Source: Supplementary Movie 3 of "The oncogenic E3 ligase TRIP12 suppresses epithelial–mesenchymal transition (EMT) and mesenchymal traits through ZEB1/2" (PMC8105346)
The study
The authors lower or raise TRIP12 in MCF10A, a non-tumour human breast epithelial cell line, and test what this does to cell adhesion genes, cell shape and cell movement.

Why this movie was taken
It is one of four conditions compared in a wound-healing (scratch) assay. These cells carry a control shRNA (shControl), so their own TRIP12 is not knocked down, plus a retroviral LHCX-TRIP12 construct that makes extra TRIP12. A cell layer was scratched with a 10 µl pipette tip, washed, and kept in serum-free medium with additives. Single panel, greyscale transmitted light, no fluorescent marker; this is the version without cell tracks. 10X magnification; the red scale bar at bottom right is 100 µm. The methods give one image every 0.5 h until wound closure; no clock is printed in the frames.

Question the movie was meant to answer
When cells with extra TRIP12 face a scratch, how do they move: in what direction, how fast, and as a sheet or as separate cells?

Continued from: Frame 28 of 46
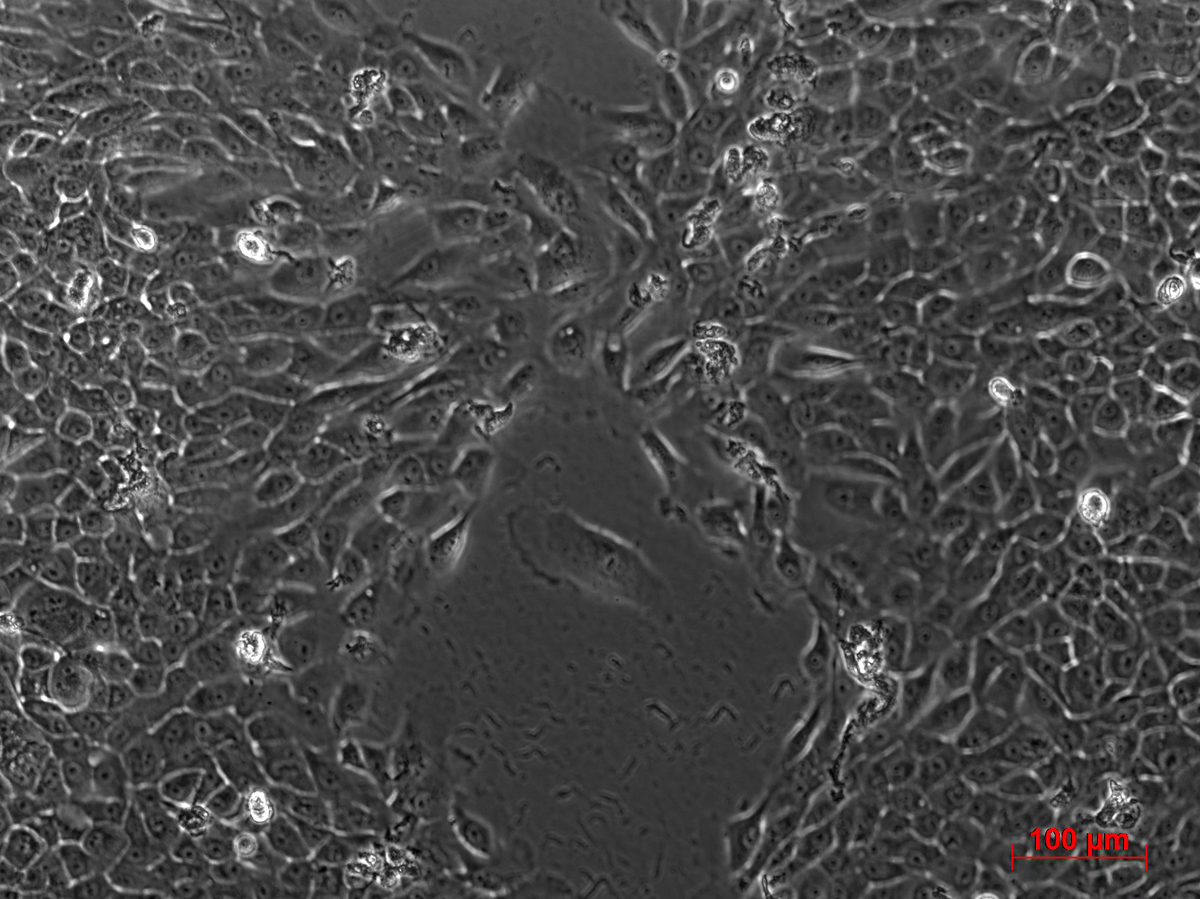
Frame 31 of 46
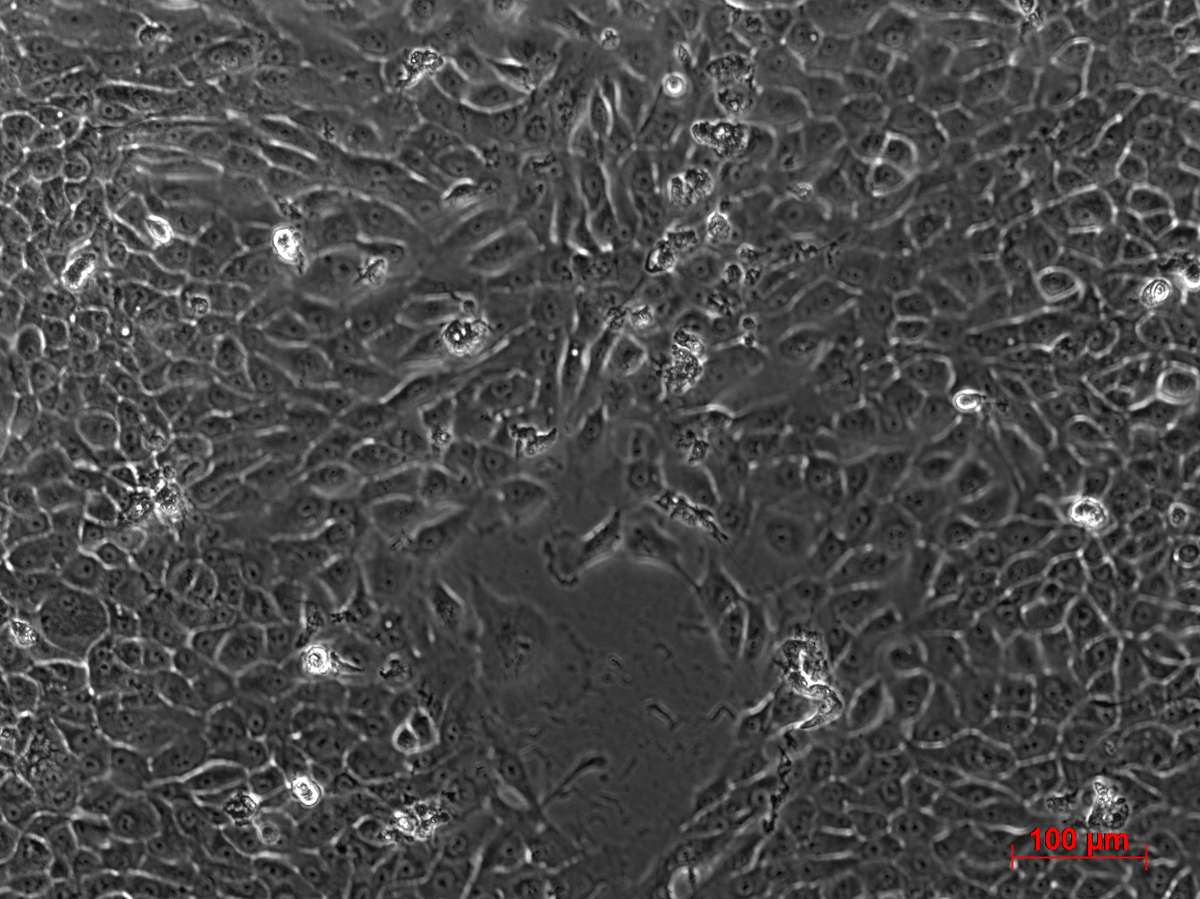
The sheets are zippering shut from the bridge outward. The upper pocket, about 150 µm wide, filled within 1.5 h, while the bridge's front moved about 120 µm down the lower gap. Midway along that gap, the margins converged from about 300 µm to below 200 µm, and attached clumps advanced 45-50 µm, so followers are again moving with the edge. Cells farther back moved only 10-25 µm, probably stretching the layer behind the front.

Along the upper seam, slender cells now lie parallel to the closure line, probably squeezed by the converging sheets. At the lower apex, neighbouring cells form a smooth concave arc while one still ruffles into the gap, so edge tension could assist crawling, though actin is not visible.

The former leader probably reached the facing margin within half an hour, then turned its broad lamella back toward the gap. It has stayed there about an hour, making its loose state look reversible.

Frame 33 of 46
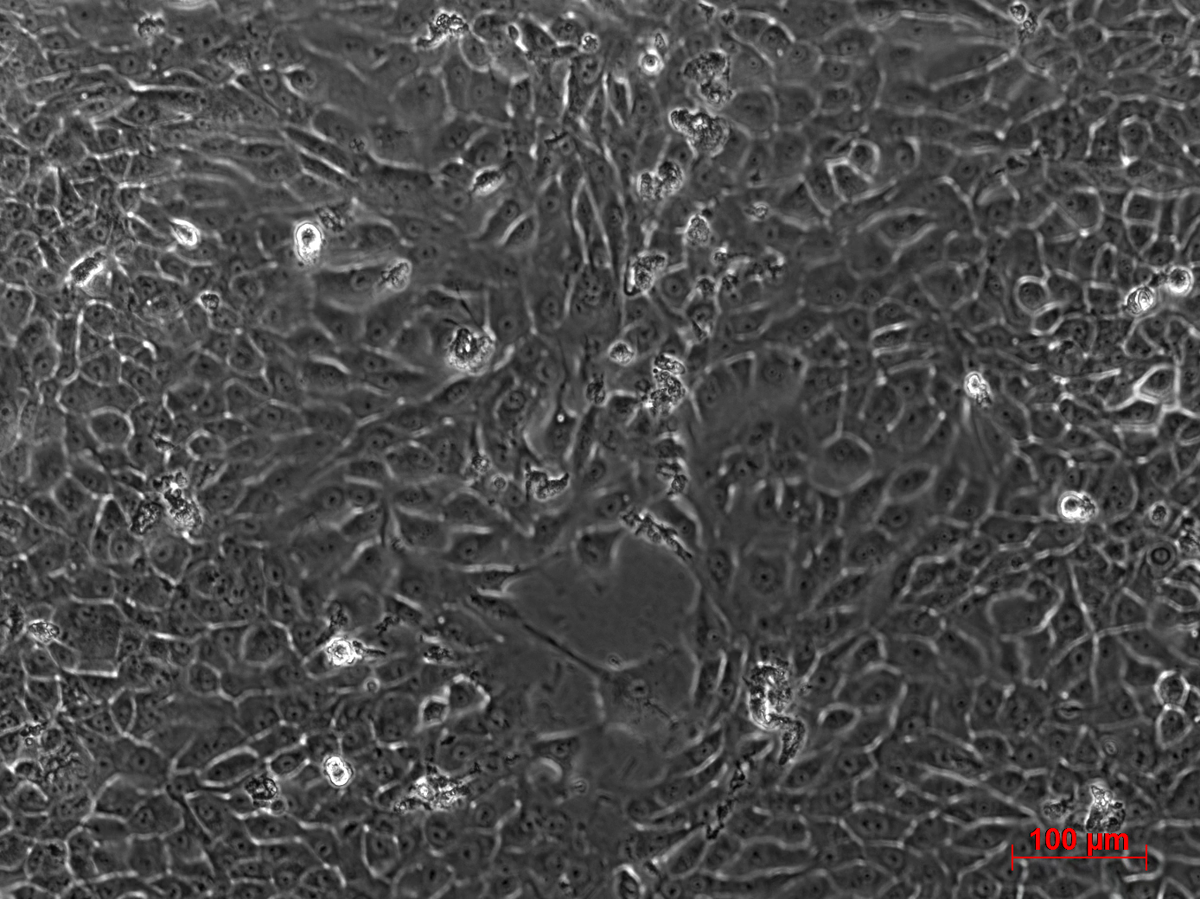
The last stretch of wound is being closed by broad crawling cells as well as by the sheets. The spread cell at the slower-closing margin, probably the former leader, crossed the lower gap again: its nucleus advanced about 95 µm in 1 h at a steady pace, and its thin lamella now meets the opposite edge. A tail roughly 100 µm long still links it to the margin it left, so adhesion at its rear releases slowly. A second lamella followed directly behind it, and flat cells fill the floor below, so this crossing has company.

This shifts my picture of zippering from the bridge: the bridge's lower edge barely advanced, while the far end filled in, leaving an enclosed pocket about 145 by 90 µm. Clumps on both flanking margins moved inward about 20-35 µm, showing that followers still contribute. Curved cell borders around the pocket could mean edge tension, but crawling explains most of the closure seen here.

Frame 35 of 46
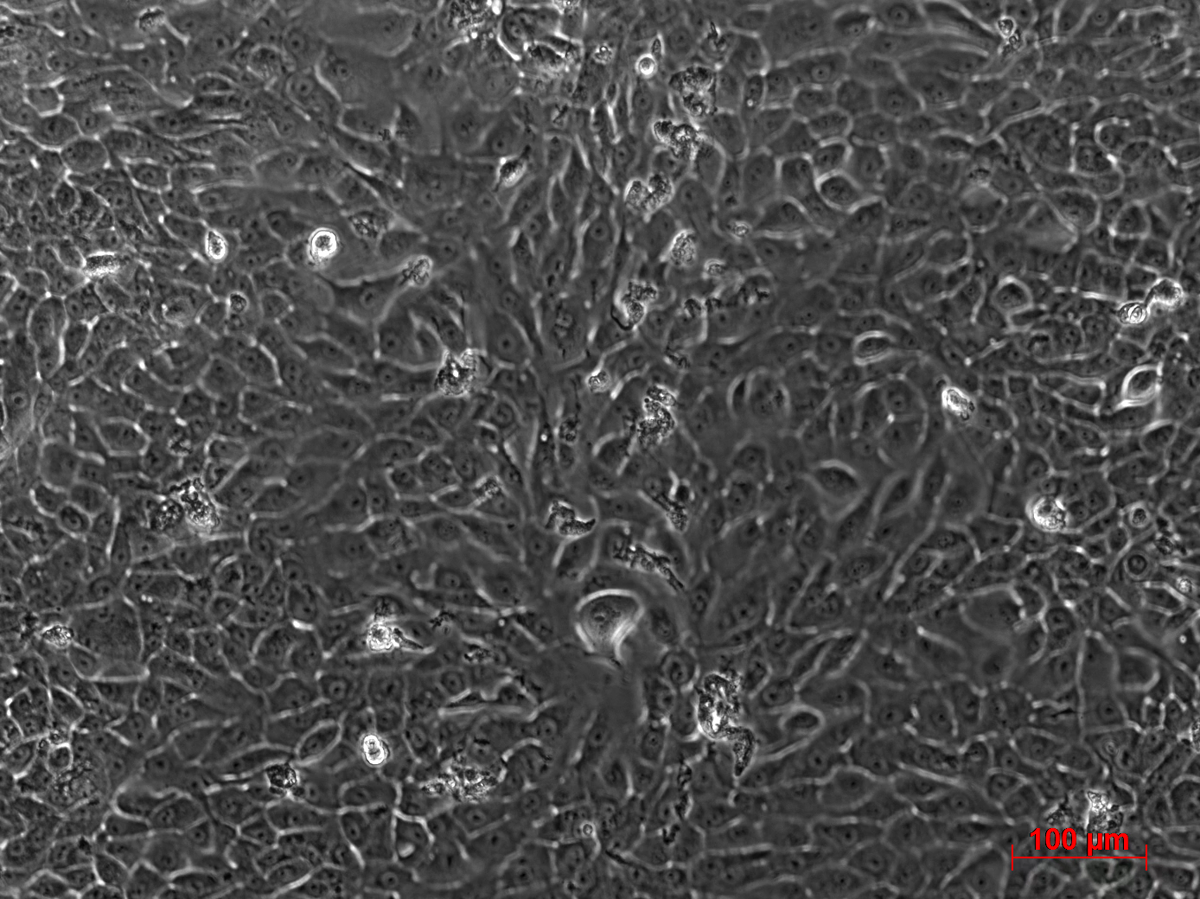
The last visible pocket has closed, with crawling cells and converging sheets filling about 145 by 90 µm within 1 h at the stated interval. Most of the floor was covered in the first half hour, as broad lamellae spread in and a cell at the pocket's upper border advanced. Clumps on both flanks moved inward about 30-35 µm, so followers also fed the closure.

The former leader reached the facing border and drew in its broad lamella. It is probably the compact cell now wedged at the seam, its raised, bright margin suggesting contraction. Its long tail has gone. Contact inhibition plus crowding could explain this. The visible nucleus argues against full mitotic rounding, but early extrusion remains possible.

Many surrounding cells now point toward the closure site, which fits inward crawling better than a dominant purse string. Extra TRIP12 has not prevented the sheets from becoming continuous, though junction maturity remains unknown.

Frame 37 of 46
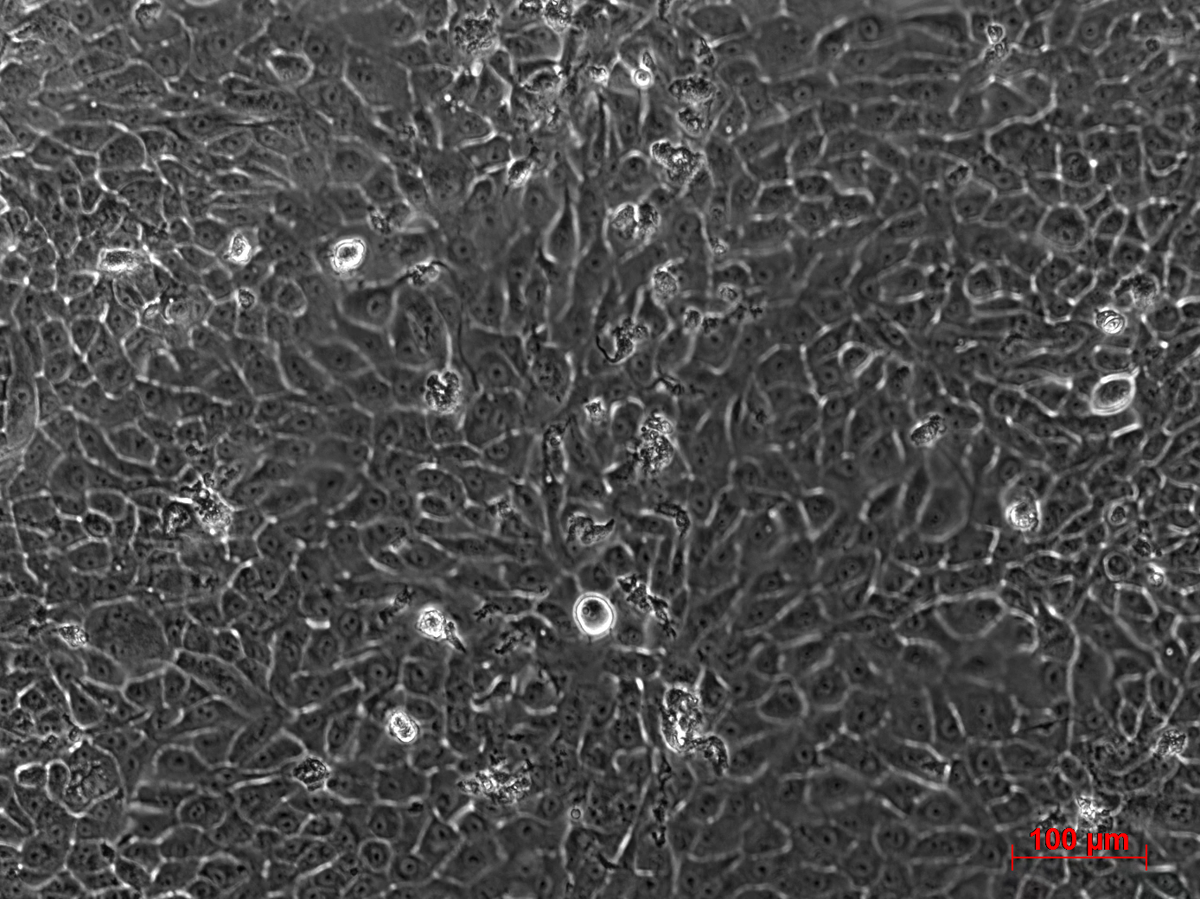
The sheets keep flowing inward after visible closure, so contact has not yet stopped the followers. Material riding on both flanks moved about 20-35 µm toward the closure site in 1 h, and clumps along the already joined upper seam moved 20-30 µm down it. Residual polarity and tension in the sheet are probably relaxing the stretched layer toward its weakest point. The last pocket's floor, previously smooth broad lamellae, now shows more distinct borders and several small polygonal cells, a shift from crawling to packing. A few thick, bright edges suggest local overlap or crowding.

The wedged cell, probably the former leader, became fully round within half an hour and is now a sphere about 30 µm across, still near the seam. My argument against mitosis no longer holds, because its rounding was only partial then. Mitosis or extrusion under crowding both fit; no metaphase plate or daughters are visible, so only its fate can decide.

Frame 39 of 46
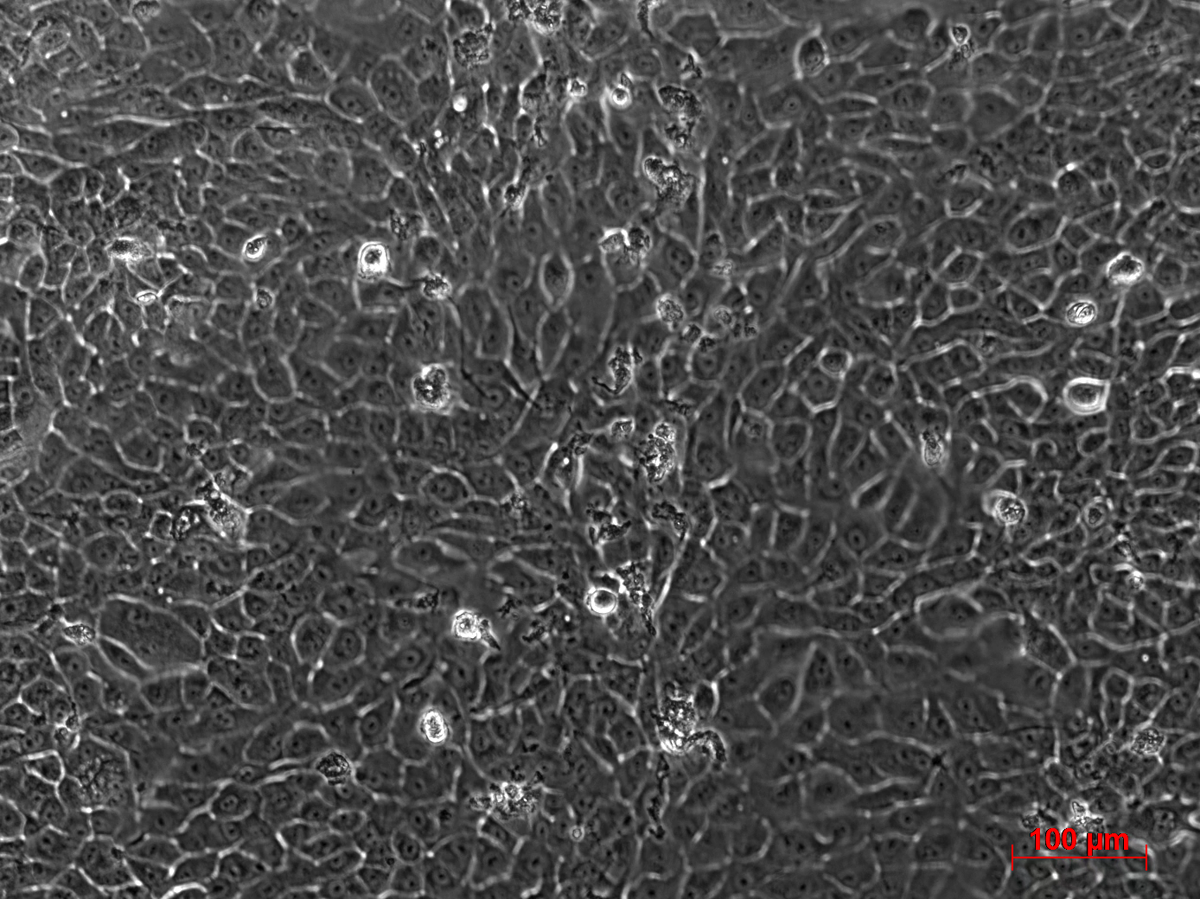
The joined sheets are still flowing inward, but the flow has become uneven and is slowing along the seam, consistent with a tissue moving from crawling to packing. Over 1 h at the stated interval, material riding beside the lower closure site moved 23-28 µm toward it on the nearer flank, and marked cells on the opposite flank moved about 10-20 µm. Clumps on the upper seam slid 15-20 µm down, while those near the last pocket barely moved, so cells there are probably being compressed. Many cells in the flanks now have sharper, polygonal borders without obvious lamellae. Bands of slender cells persist, so tension has probably not fully relaxed.

The round cell at the seam did not divide: it shrank from about 30 to 23 µm and stayed single. That weakens mitosis and favours extrusion or death of a crowded cell, although focus could exaggerate the shrinkage. If it is the former leader, it has not settled back into the layer.

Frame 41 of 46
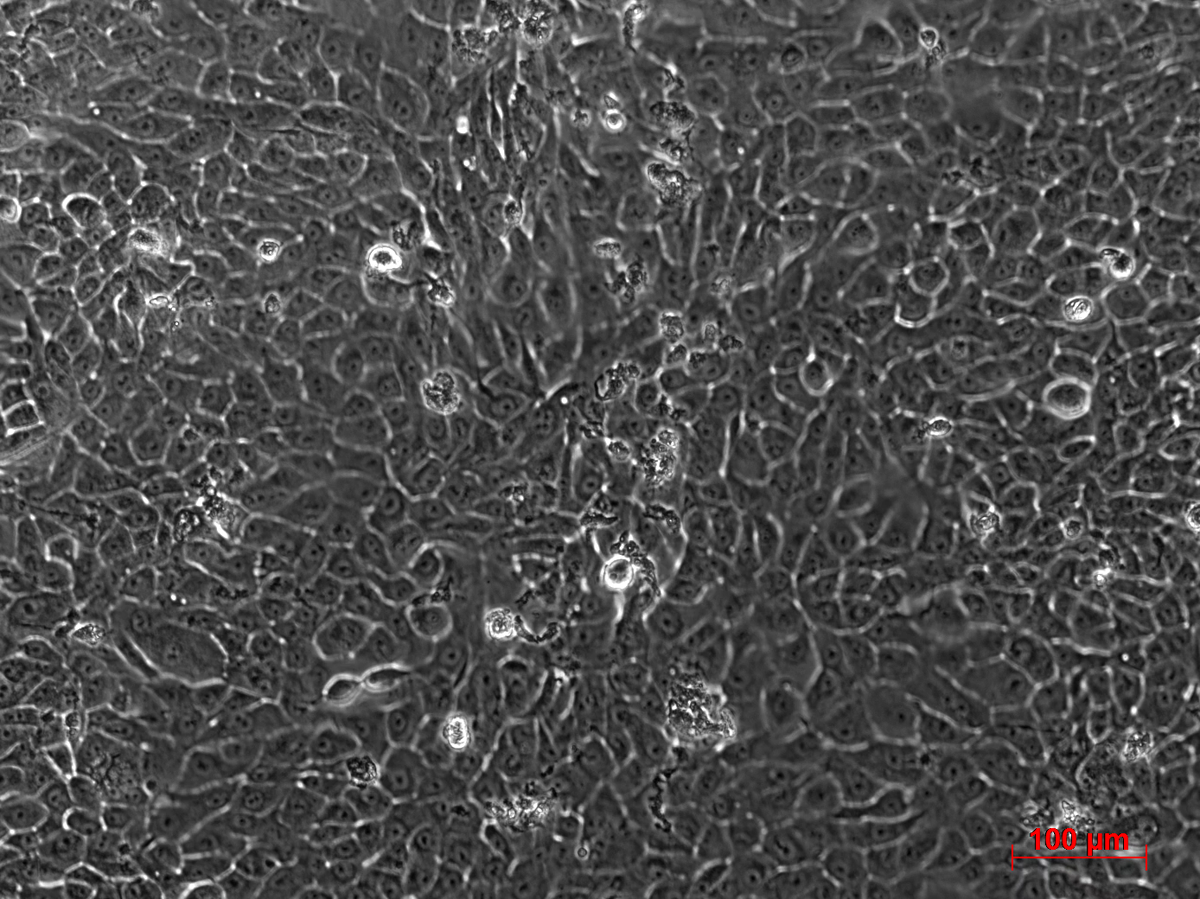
The joined layer is still compressing around the last closure site, but the push there now comes mostly from one lower flank, while elsewhere it settles into epithelial packing. Over 1 h at the stated interval, cells and clumps on that flank moved about 16-24 µm inward. Facing them across the lower seam, the nearest cells hardly moved and one clump was carried roughly 10-15 µm back outward, although cells farther behind still advanced about 6-11 µm. The seam is therefore being displaced rather than squeezed evenly, probably because one sheet pushes harder. The upper flanks moved only about 5-14 µm and seam clumps about 0-15 µm. Cells caught between should crowd, and slender cells on one flank there have become more polygonal, with rounder outlines. Slender bundles persist along the upper seam, so tension has not relaxed everywhere.

Nearby, a paired, bright-edged body joined by a narrow waist appeared within one interval. It could be a cell finishing cytokinesis, but no rounded mother was clear beforehand, so two cells lifting under compression also fit.

The round cell stayed single and slid about 24 µm up the seam. It is now roughly 25 µm across, after briefly looking larger, so its earlier shrinkage is weaker evidence for death than I suggested; extrusion remains possible.

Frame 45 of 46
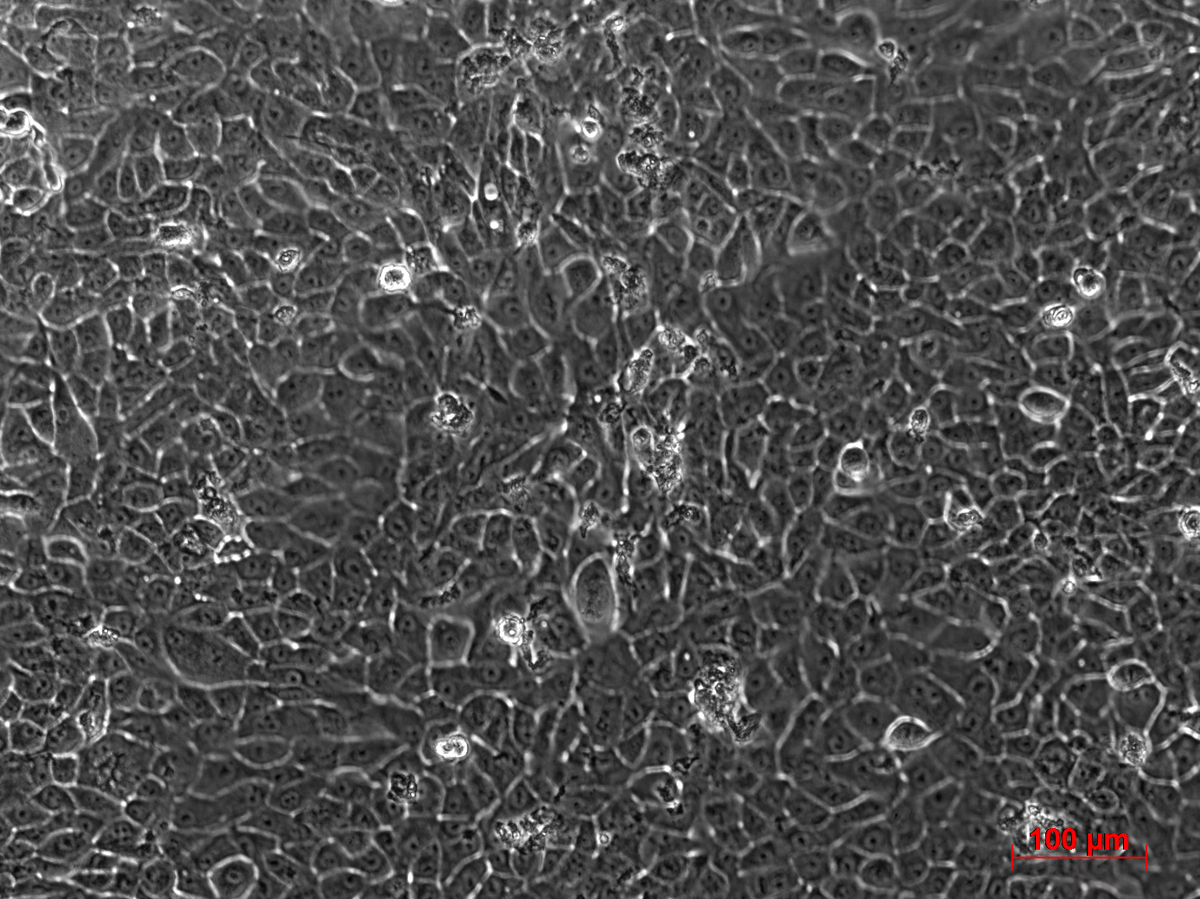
The closed layer is shifting from inward flow to rearrangement near the seam, and the round cell there has spread again instead of being shed. Over 2 h at the stated interval it enlarged, then elongated into a flat-looking oval of about 35 by 58 µm with a granular interior and no daughters, so my extrusion or death reading now looks unlikely. If it is the former leader, it has probably re-established integrin adhesion, though its bright, raised border suggests it is not yet fully integrated.

The paired body lost its bright outline within one interval, consistent with daughters flattening but also with briefly lifted neighbours settling.

Cells farther back on both flanks still moved inward, about 13-21 µm in 2 h, slower than before. Beside the lower seam the flow has almost ceased, at about 5-10 µm, and the clump already pushed outward drifted another 10 µm or so the same way. Cells arriving from behind are therefore probably being packed rather than passed on. Many slender cells along the upper seam became polygonal, probably as tension eased. Despite extra TRIP12, the layer returns to cobblestone packing.

